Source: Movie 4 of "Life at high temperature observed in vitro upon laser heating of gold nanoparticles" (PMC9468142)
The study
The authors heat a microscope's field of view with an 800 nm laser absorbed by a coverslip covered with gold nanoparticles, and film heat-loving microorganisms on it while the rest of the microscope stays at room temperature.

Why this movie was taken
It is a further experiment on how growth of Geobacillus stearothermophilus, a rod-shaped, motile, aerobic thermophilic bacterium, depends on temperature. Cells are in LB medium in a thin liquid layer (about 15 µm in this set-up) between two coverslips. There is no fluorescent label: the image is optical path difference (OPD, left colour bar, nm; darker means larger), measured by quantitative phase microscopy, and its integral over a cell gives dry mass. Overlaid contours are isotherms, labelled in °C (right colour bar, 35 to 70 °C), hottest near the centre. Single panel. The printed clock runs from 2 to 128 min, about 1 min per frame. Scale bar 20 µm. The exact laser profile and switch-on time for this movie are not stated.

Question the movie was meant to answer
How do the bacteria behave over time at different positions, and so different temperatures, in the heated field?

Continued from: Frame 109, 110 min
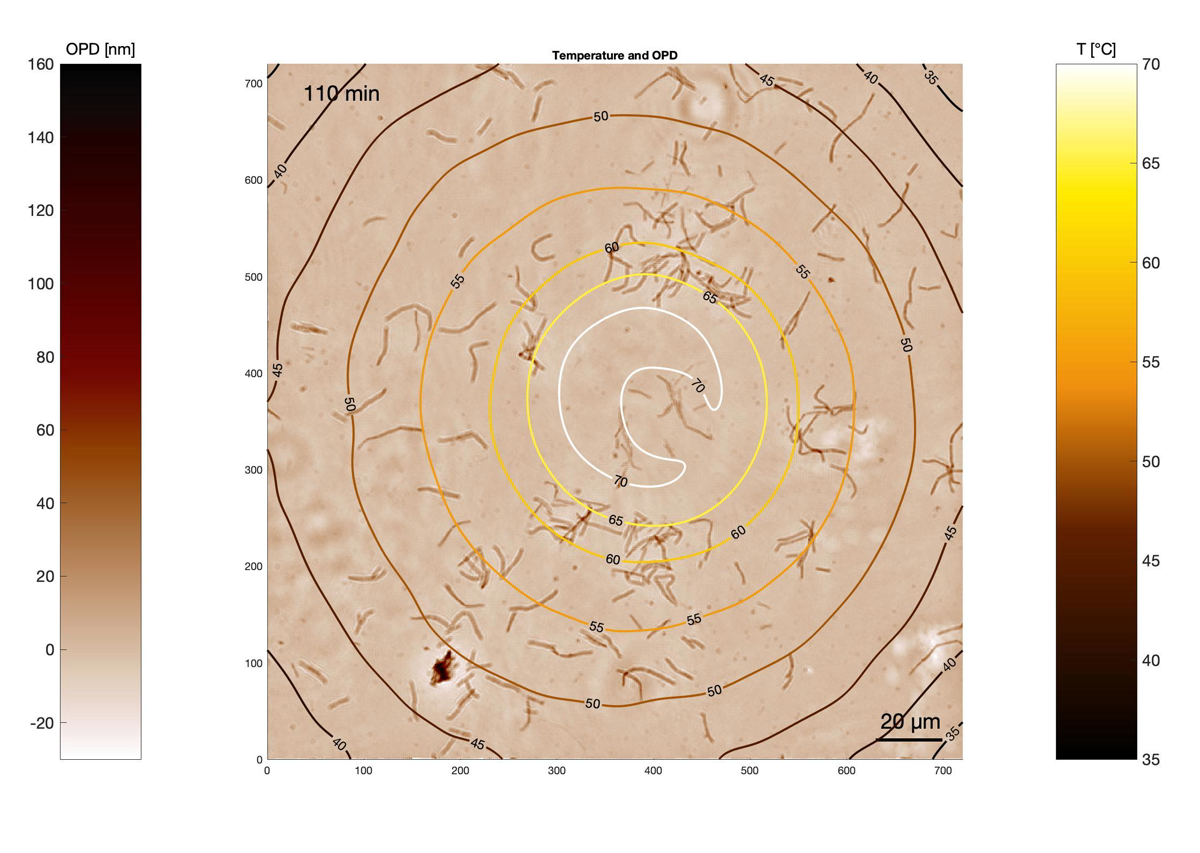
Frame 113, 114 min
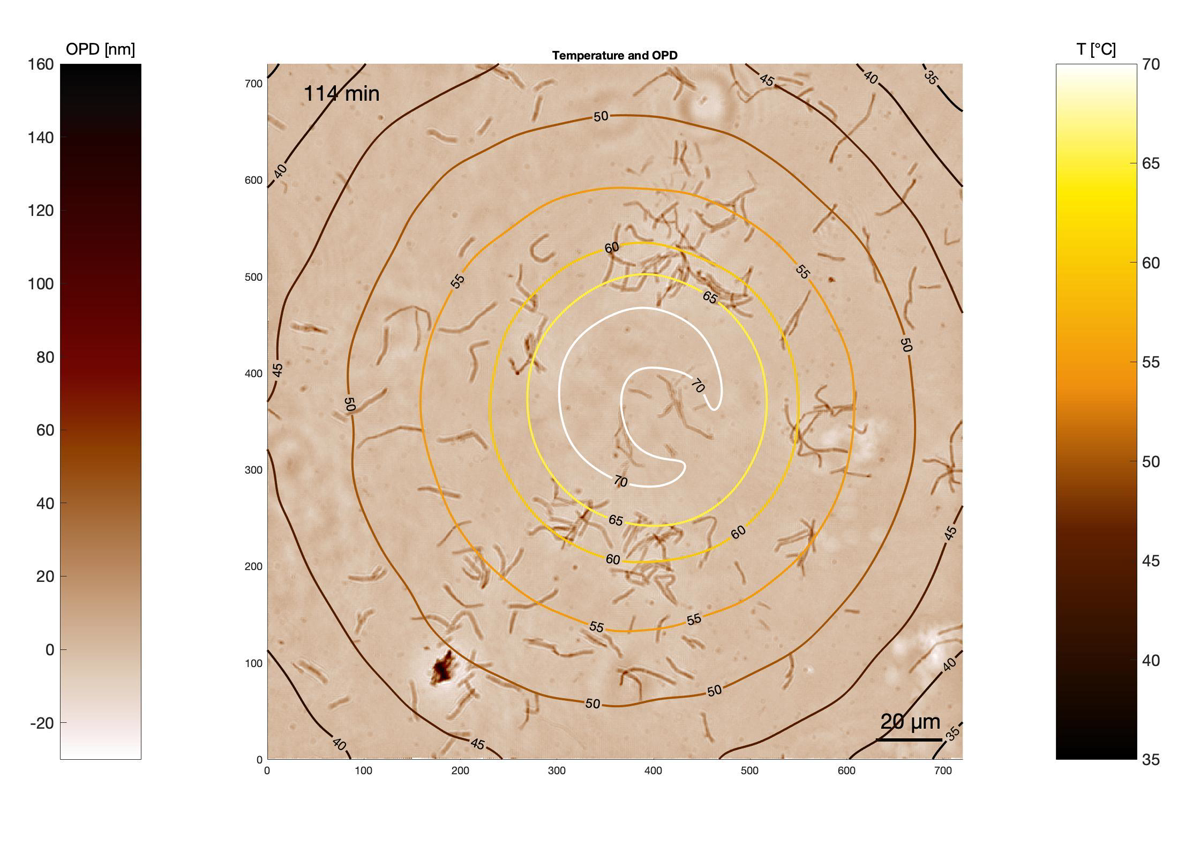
The compact bundle near 65 °C unfolds. It is still tight at 112 min, begins to shift by 113 min, and by 114 min a bent chain has swung outward about a joint into the space between the 60 and 65 °C contours. A pair of rods stays pressed side by side and keeps its high OPD, while the rest of the dark patch goes as the rods separate, which supports the earlier reading that overlap, rather than new mass, made it dark. A joint between cells turned by flagella, flow or pushing from elongating neighbours would allow this.

In cooler medium, a short rod that lay between 45 and 50 °C turns and drifts 4 to 8 µm each minute from 110 min, lies across the 45 °C contour by 112 min and stays there to 114 min. That is far slower than flagellar swimming, so drift or brief sticking to the glass is likelier.

The largest warm-band group rearranges without a clear gain in length. The hooked chains at 50 to 55 °C and the cells near 70 °C stay unchanged.

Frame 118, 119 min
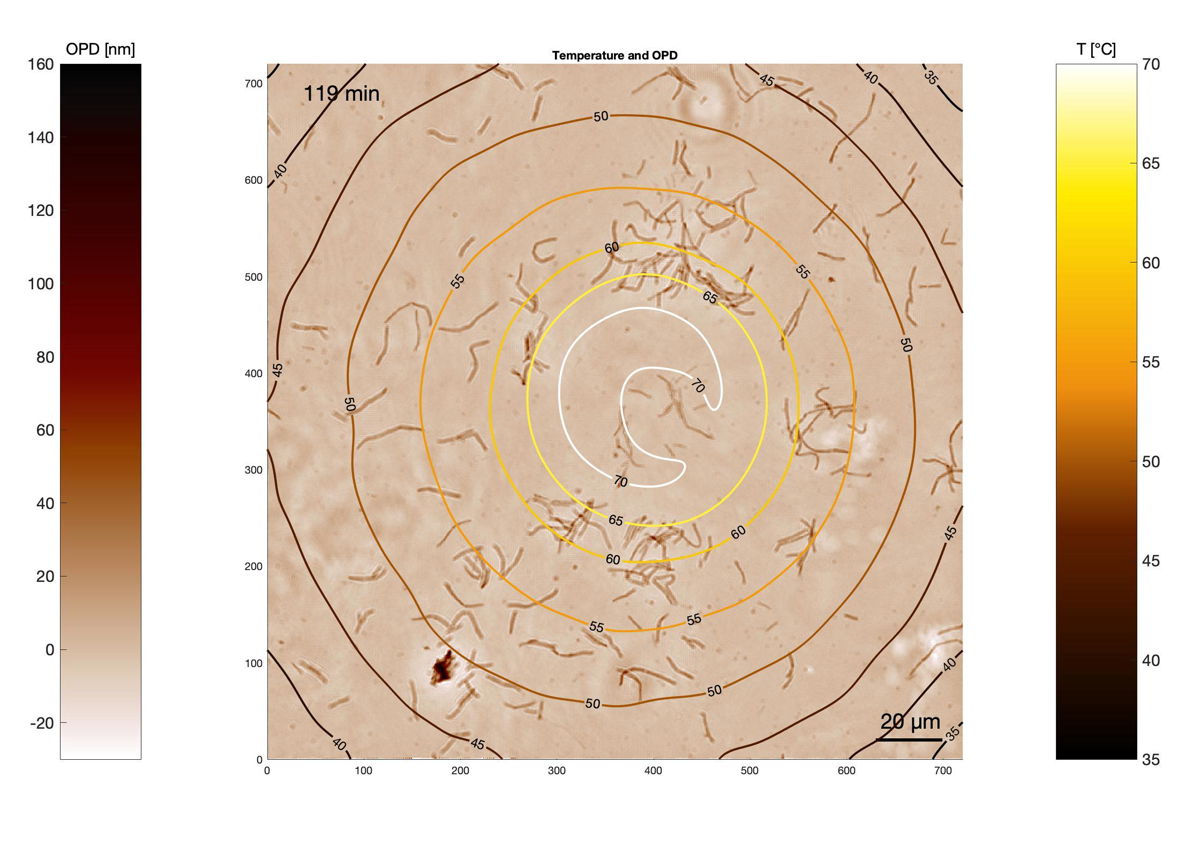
The unfolded bundle near 65 °C settles into an open arrangement. Between 114 and 115 min its swung chain turns to lie along the 65 °C contour with its tip bent outward, and from then to 119 min little changes: a pair of rods remains side by side with high OPD, and a few shorter rods point to the hotter side of the contour. The pieces stay in contact, so they are probably joined end to end or entangled and pivot about shared contacts, driven by flow, flagella or pushing neighbours. Sitting on slightly hotter ground for a few minutes says little about whether they tolerate it.

Across the heated centre, rods in the tangle between 60 and 65 °C fan out and line up side by side toward the 65 °C contour. Slow elongation may contribute, but the number of separate rods is too uncertain to claim division.

The hooked chains at 50 to 55 °C keep their lengths, and the cells near 70 °C remain still and intact. Diffuse rings persist between 45 and 50 °C, so some cells probably remain in the liquid.

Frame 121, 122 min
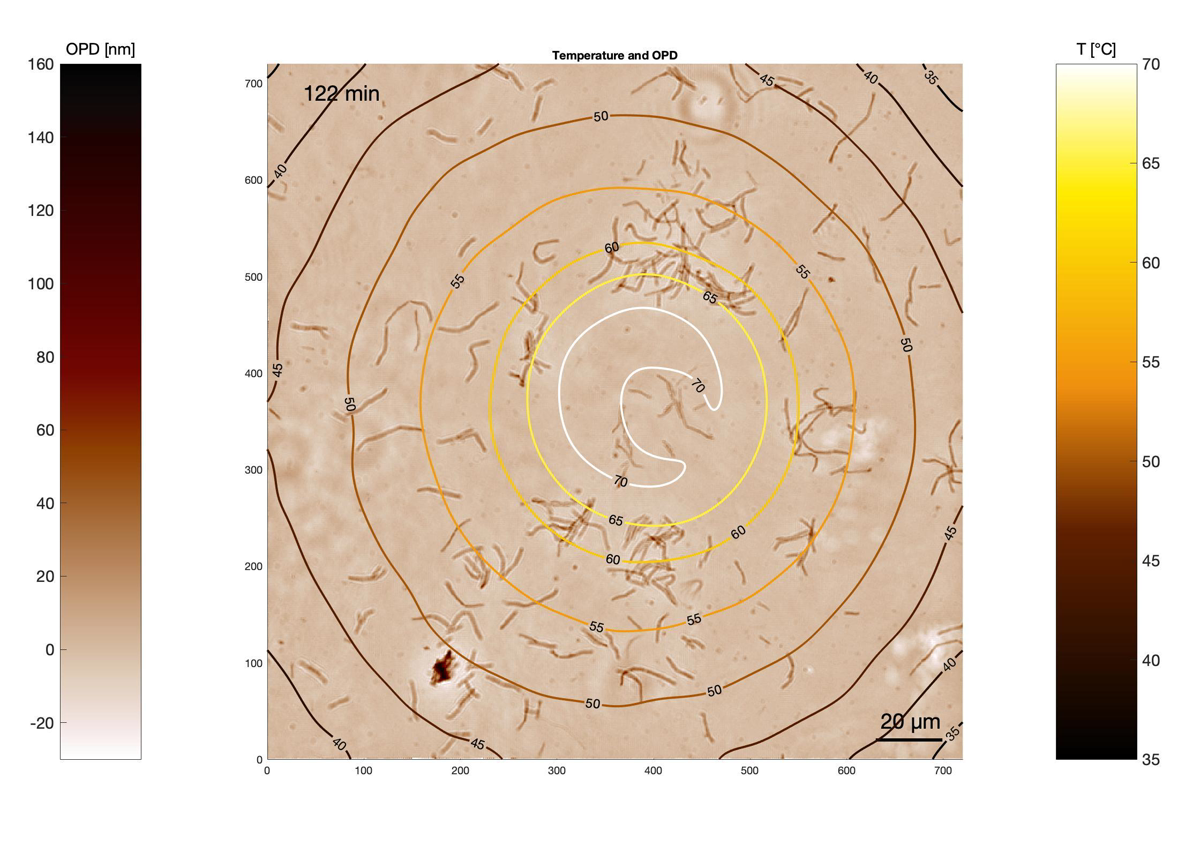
Three minutes add no growth that can be resolved, and the system mainly shows how loosely some cells are held. The group near 65 °C keeps its open arrangement: a side-by-side pair, a bent chain along the 65 °C contour and short rods pointing to its hotter side, which spread slightly by 122 min. Staying joined for eight minutes after unfolding supports cells linked or entangled at shared contacts. Neighbouring warm-band tangles shift slightly without a clear gain in length.

Between 50 and 55 °C, a few short rods change place and angle between 119 and 121 min, after which a longer oblique rod and a bent line lie there. Growth cannot build that much wall in two minutes, so turning, arrival from the liquid or end-to-end contact is likelier. The hooked chains nearby and the cells near 70 °C stay unchanged. Diffuse patterns continue to shift near 45 to 50 °C, probably from out-of-focus cells.

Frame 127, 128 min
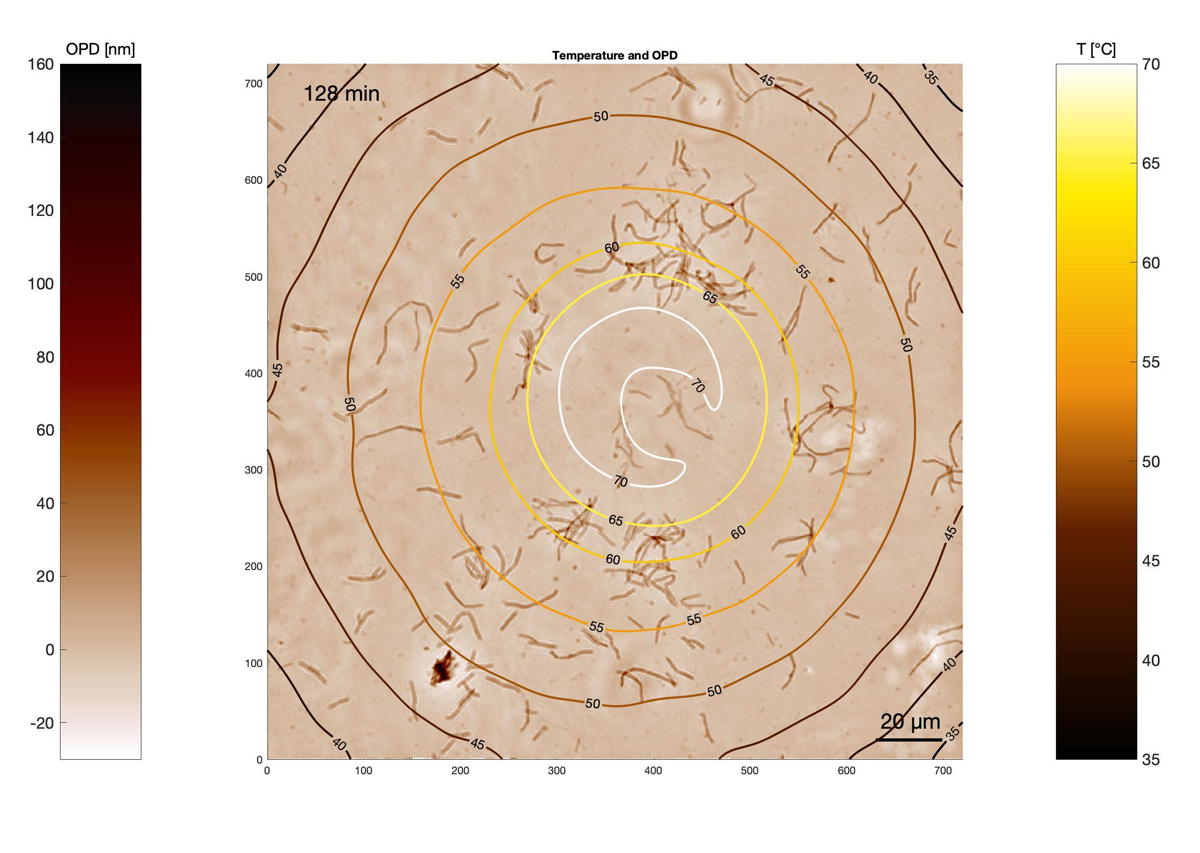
Six minutes add little growth that can be seen, and the warm-band chains mainly rearrange. In the largest group, chains shift into an open arc along the 60 °C contour, while those across the heated centre crowd together between 60 and 65 °C. The loose group between 55 and 60 °C draws into a more closed loop, with higher OPD where rods cross. The group near 65 °C stays open, and its paired rods fan apart.

Over the whole movie, dry mass on the glass rises about 4.8-fold at 60 to 65 °C, 2.8-fold at 55 to 60 °C and 1.4-fold at 50 to 55 °C, and hardly at all at 45 to 50 °C. An isolated angled rod near 57 °C triples its own mass, so growth in place accounts for much of this. The two warmer bands thus double about every 50 to 55 and 85 to 90 minutes, well short of the 15 to 25 minutes assumed possible; oxygen shortage or loss of daughters could explain the shortfall. Diffuse rings in cooler medium suggest cells still moving in the liquid.

The central cells, on the crescent-shaped 70 °C contour and in its slightly cooler notch, have not moved or grown appreciably since about 11 min, yet remain intact. Arrest or death near this temperature is likely, but viability is untested.

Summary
*Geobacillus stearothermophilus* grows by turning nutrients and oxygen into protein and wall, lengthening its side wall and dividing; daughters that stay joined form chains. Heat speeds this work until cell components fail, so a gradient from about 35 to 70 °C gives neighbouring cells different growth conditions.

In the first nine minutes cells at the centre, near 70 °C, shift and turn; by 11 min they stop, and they stay still and intact without growth to the end. Cells at 55 to 65 °C begin to grow within about 20 minutes. At 60 to 65 °C their dry mass on the glass is about 1.7 times its early level by 37 min, 2.2 by 52 min, 3.4 by 82 min and 4.8 by 128 min, as single rods become crossing chains and tangles around the heated centre. At 55 to 60 °C it rises 2.8-fold and at 50 to 55 °C 1.4-fold. Diffuse rings in cooler medium probably came from out-of-focus cells swimming or drifting.

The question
The movie answers this for cells on the glass. Position sets growth: mass doubles about every 50 to 55 minutes at 60 to 65 °C, every 85 to 90 minutes at 55 to 60 °C, and in roughly three hours at 50 to 55 °C, with little net change at 45 to 50 °C and none at 68 to 70 °C. The gain appears on several sides of the centre, which favours temperature over a local accident, and isolated rods lengthen in place, so it is not only arrival. Chains spread just past the 65 °C contour late on, from about 95 min, but may do so by extension from cooler ground. Below 50 °C cells come and go, so their division cannot be judged. These values describe zones of attached cells, not single-cell rates; an exact optimum and death near 70 °C remain unmeasured.

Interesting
First, growth starts early but is slow everywhere. A related *Geobacillus* doubles in about 19 minutes at 62 to 66 °C and slows when oxygen runs short [PMC10689506]. Over 55 to 68 °C, doubling lengthens from about 60 minutes early to about 80 late. Oxygen shortage in the film, or daughters swimming away, could explain both. I am confident in the rates but not their cause; an oxygen sensor, or a film under flowing medium, would separate them.

Second, new cells stay in chains and tangles while others probably move in the liquid. Daughters may fail to separate, as in *Bacillus subtilis*, where one sigma factor controls both flagella and separating enzymes [PMC13277317], or simply stick to one another. I am fairly sure of the tangles and unsure of the mechanism. Membrane and flagellar stains, with a separation-enzyme mutant, would test it.

Third, the upper limit is sharp: chains grow at the 65 °C contour, yet cells near 70 °C, a few tens of micrometres away or less, go still within minutes and never grow. They may be dead but unlysed, reversibly arrested, or, for the stillness alone, stuck to the glass. I am confident they neither move nor grow, but their state is unknown. Cooling them to 60 °C and adding a viability dye would decide.

